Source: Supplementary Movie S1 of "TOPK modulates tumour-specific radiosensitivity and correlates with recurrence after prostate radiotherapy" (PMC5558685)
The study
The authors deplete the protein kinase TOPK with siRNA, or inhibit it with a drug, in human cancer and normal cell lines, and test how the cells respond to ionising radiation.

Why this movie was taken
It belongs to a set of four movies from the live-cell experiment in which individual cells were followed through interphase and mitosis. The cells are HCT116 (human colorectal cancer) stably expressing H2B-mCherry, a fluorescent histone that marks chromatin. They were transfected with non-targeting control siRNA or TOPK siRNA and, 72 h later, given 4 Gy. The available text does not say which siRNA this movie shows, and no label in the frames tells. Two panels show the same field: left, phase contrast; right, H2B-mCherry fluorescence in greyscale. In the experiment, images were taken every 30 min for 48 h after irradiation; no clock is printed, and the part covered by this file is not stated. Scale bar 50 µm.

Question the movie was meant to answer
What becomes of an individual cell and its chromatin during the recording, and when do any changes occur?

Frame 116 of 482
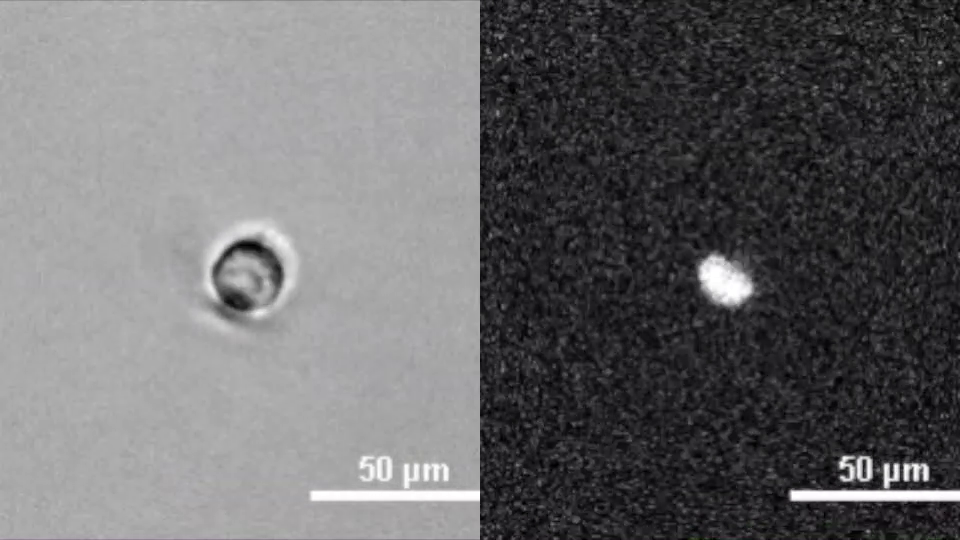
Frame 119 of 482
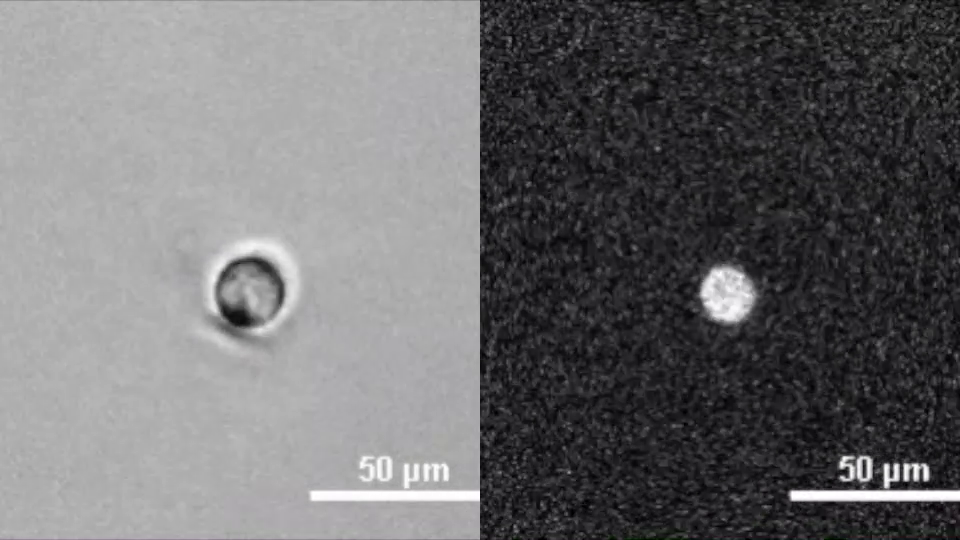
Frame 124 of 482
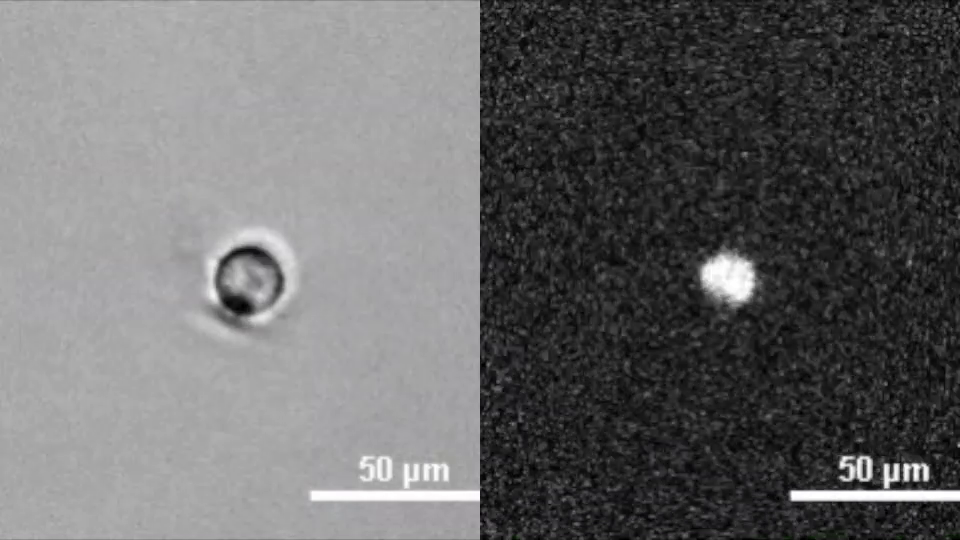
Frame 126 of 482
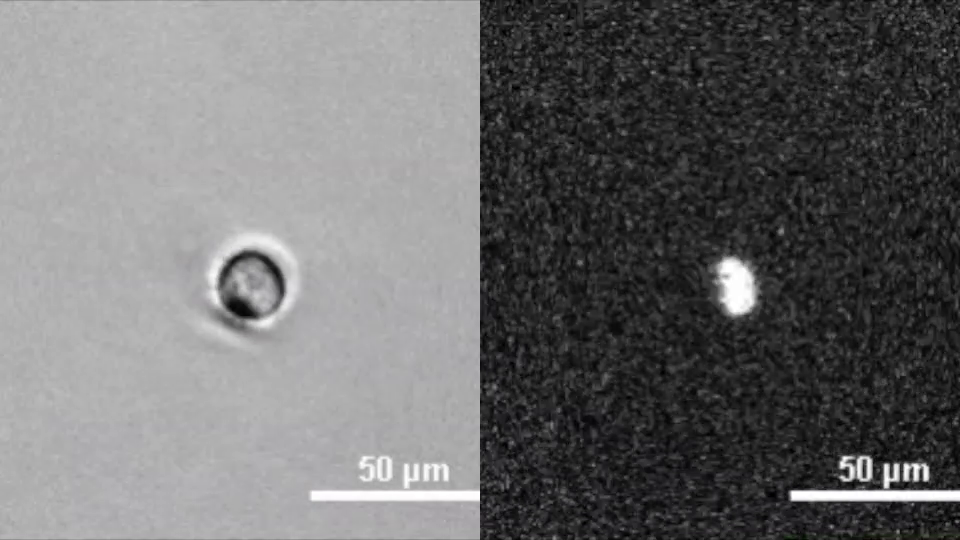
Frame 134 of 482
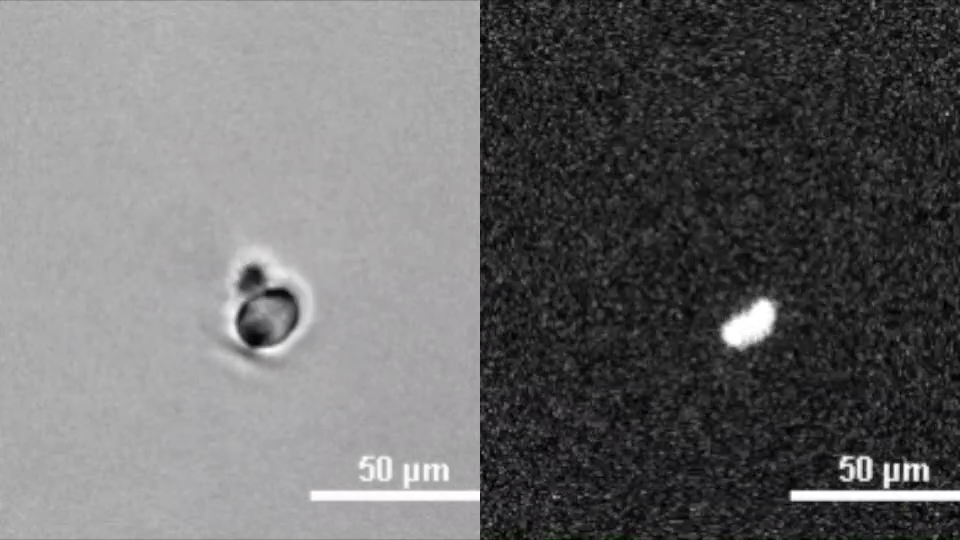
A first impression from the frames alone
One chromatin mass alternates between a crisp mottled disc and a bright compact oval, and never separates. H2B-mCherry is a brighter oval at frame 83, broad at 97 and 110, an oval at 116, a sharply bounded mottled disc at 119, and an oval again at 126 and 134. The oval looks brighter and more uniform than the disc, as expected if one flattened object is seen edge-on and then face-on. Inference: a lens-shaped or soft interphase nucleus is turning or being squeezed in a loosely attached cell, or a thick chromosome plate is rocking in a mitosis that never reaches anaphase. The nucleolus-like spots in phase contrast favour interphase but are unlabelled. The two readings differ greatly: interphase death or death in a delayed mitosis.

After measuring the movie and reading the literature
Turning or squeezed nucleus, or stuck chromosome plate?
In one irradiated cancer cell captioned as stuck in cell division, the glowing DNA mass repeatedly switches between a disc and an oval before the cell dies; the first switch looks like an ordinary turning or squeezed nucleus, while the last could be either that or a failed division.

Stated first: nothing in this movie marks cell-cycle stage, and two control measurements speak against an all-interphase reading.

One rounded HCT116 cell, irradiated and per the legend TOPK-depleted, carries one H2B mass that alternates between disc and oval and then dies. The file holds 193 distinct images, 48 h at the legend's 15 min. Ten images in three episodes before blebbing are ovals: 7.75-8.25 h, 11-11.5 h and 12.5-13.25 h. Discs return between them. The oval's even whiteness is partly display clipping, but a fit allowing for clipping keeps the shape change: long half-axis near 33 px, short one from 29 to about 20. The first reader's observation is therefore confirmed.

Its meaning differs by episode. In Movie S2 a rounded cell becomes oval in 7 of 37 images before its own division, with unchanged total signal. The first S1 episode (3 images, AR up to 1.39, total 0.92-0.94 of trend, then discs for over 2 h) matches that. I infer a turned or squeezed interphase nucleus, about 85%.

The later seven ovals are ambiguous. All 3 dividing cells measured in S2 and S4 reached at least 1.6 times their disc's amplitude in some image before anaphase, 6 of 8 plate images; the S1 cell did so in 0 of 10 ovals. That favours interphase. However, a dividing S4 cell, two images before anaphase, has half-axes 33.8/18.2 and 1.3 times disc amplitude, virtually identical to S1 at 12.75 h. A real S2 plate also turned into a broad mass one image before anaphase. The S1 total drops to 0.78-0.86 in the most elongated ovals measured, as in S2 plates and unlike S2 interphase ovals. These ovals also exceed the AR of every S2 interphase oval. The authors' caption, 'failure to progress past metaphase', thus remains nearly as likely as interphase for this episode.

The paper reports no significant change in mitotic length, and its Figure 3A plots only mitosis and interphase bars; Figures 2 and 4 do not show this experiment.

Turning and squeezing are not separated: total signal is conserved by both. Nucleoli were not demonstrated. Nuclear deformation in late G2 and after DNA damage is already published. What remains new is small: in one cell, an early oval that mimics a plate is matched by interphase nuclei. Cause is untested, and every movie supplied is TOPK-depleted and irradiated. A z-stack with lamin and tubulin would settle it.

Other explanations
1. Delayed or failed mitosis with a rocking plate (the authors' caption): about 45% for k44-53, about 10% for k31-33. For: points 1-5 above. Against: 0 of 10 images reach the plate amplitude that 3 of 3 dividing cells reached; bean shapes.
2. Late G2/early prophase deformation without completed entry: within the interphase reading; about 20% for the last episode. For: S2 ovals at k33-35, under 1.5 h before its plate at k38. Not separable here.
3. Early apoptotic shrinkage: about 5% as sole cause; disc returns full-sized at k47, but it may contribute at k52-55 as blebs appear.
4. Artefact (focus, clipping, repeated frames): under 5%; 193 distinct images, constant long axis, and a clipping-corrected fit that recovers simulated shapes (noise model assumed; thin-plate amplitude 11% too high). Clipping exaggerates uniformity.
Turning versus squeezing: constant long axis and changing angle favour turning, bean shapes favour bending; total signal cannot separate them in widefield because both conserve it.

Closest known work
Nearest opened: PMC10338514 (passages): nuclear shape fluctuations become inward and larger in late G2 and early prophase. Same: transient reversible deformation before mitosis. Differs: mostly local, small deformations, no irradiation, no whole-nucleus disc-oval switching in the passages read.
PMC13751303 (passages): DNA damage, including irradiation (at 8 h, not 2 h), gives microtubule-driven nuclear fluctuations. Same: damaged nuclei deform at about 8 h. Differs: local fluctuations; no TOPK in passages read. S2 ovals begin at 1-3 h, earlier, so it does not explain all.
PMC12174318 (passages): envelope invaginations after PARP inhibition; related only.
Not opened: PMC12457614, PMC5081682 (abstracts only). Interphase nuclear rotation is general knowledge; searches found no direct paper.
Left as new: only that one published 'metaphase failure' example contains an early oval episode that matches interphase nuclei in a companion movie.

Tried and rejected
My earlier claim that all S1 ovals differ cleanly from true plates: withdrawn. It omitted S2 k29 and, once S4 was fitted with both cells at once, S4 k27 matched S1 k51. Phase-texture test: failed its positive control (S2 plates 17.7-19.1 against about 20 in interphase). Phase spots versus H2B-poor holes: matched 0.250, mismatched 0.231, p = 0.18 over 36 images, no positive control, so nucleoli are not demonstrated. Total signal as a turning-versus-squeezing test: cannot discriminate. Threshold segmentation alone: biased by clipping. First S4 segmentation lost when cells touched, replaced in a check for the left cell up to k28; the right S4 plate (k34) was not fitted. In S2 k37 (prometaphase by eye) the fit gives AR 1.45 and amplitude about equal to the disc, another mitotic image without plate brightness, not counted among the 8.

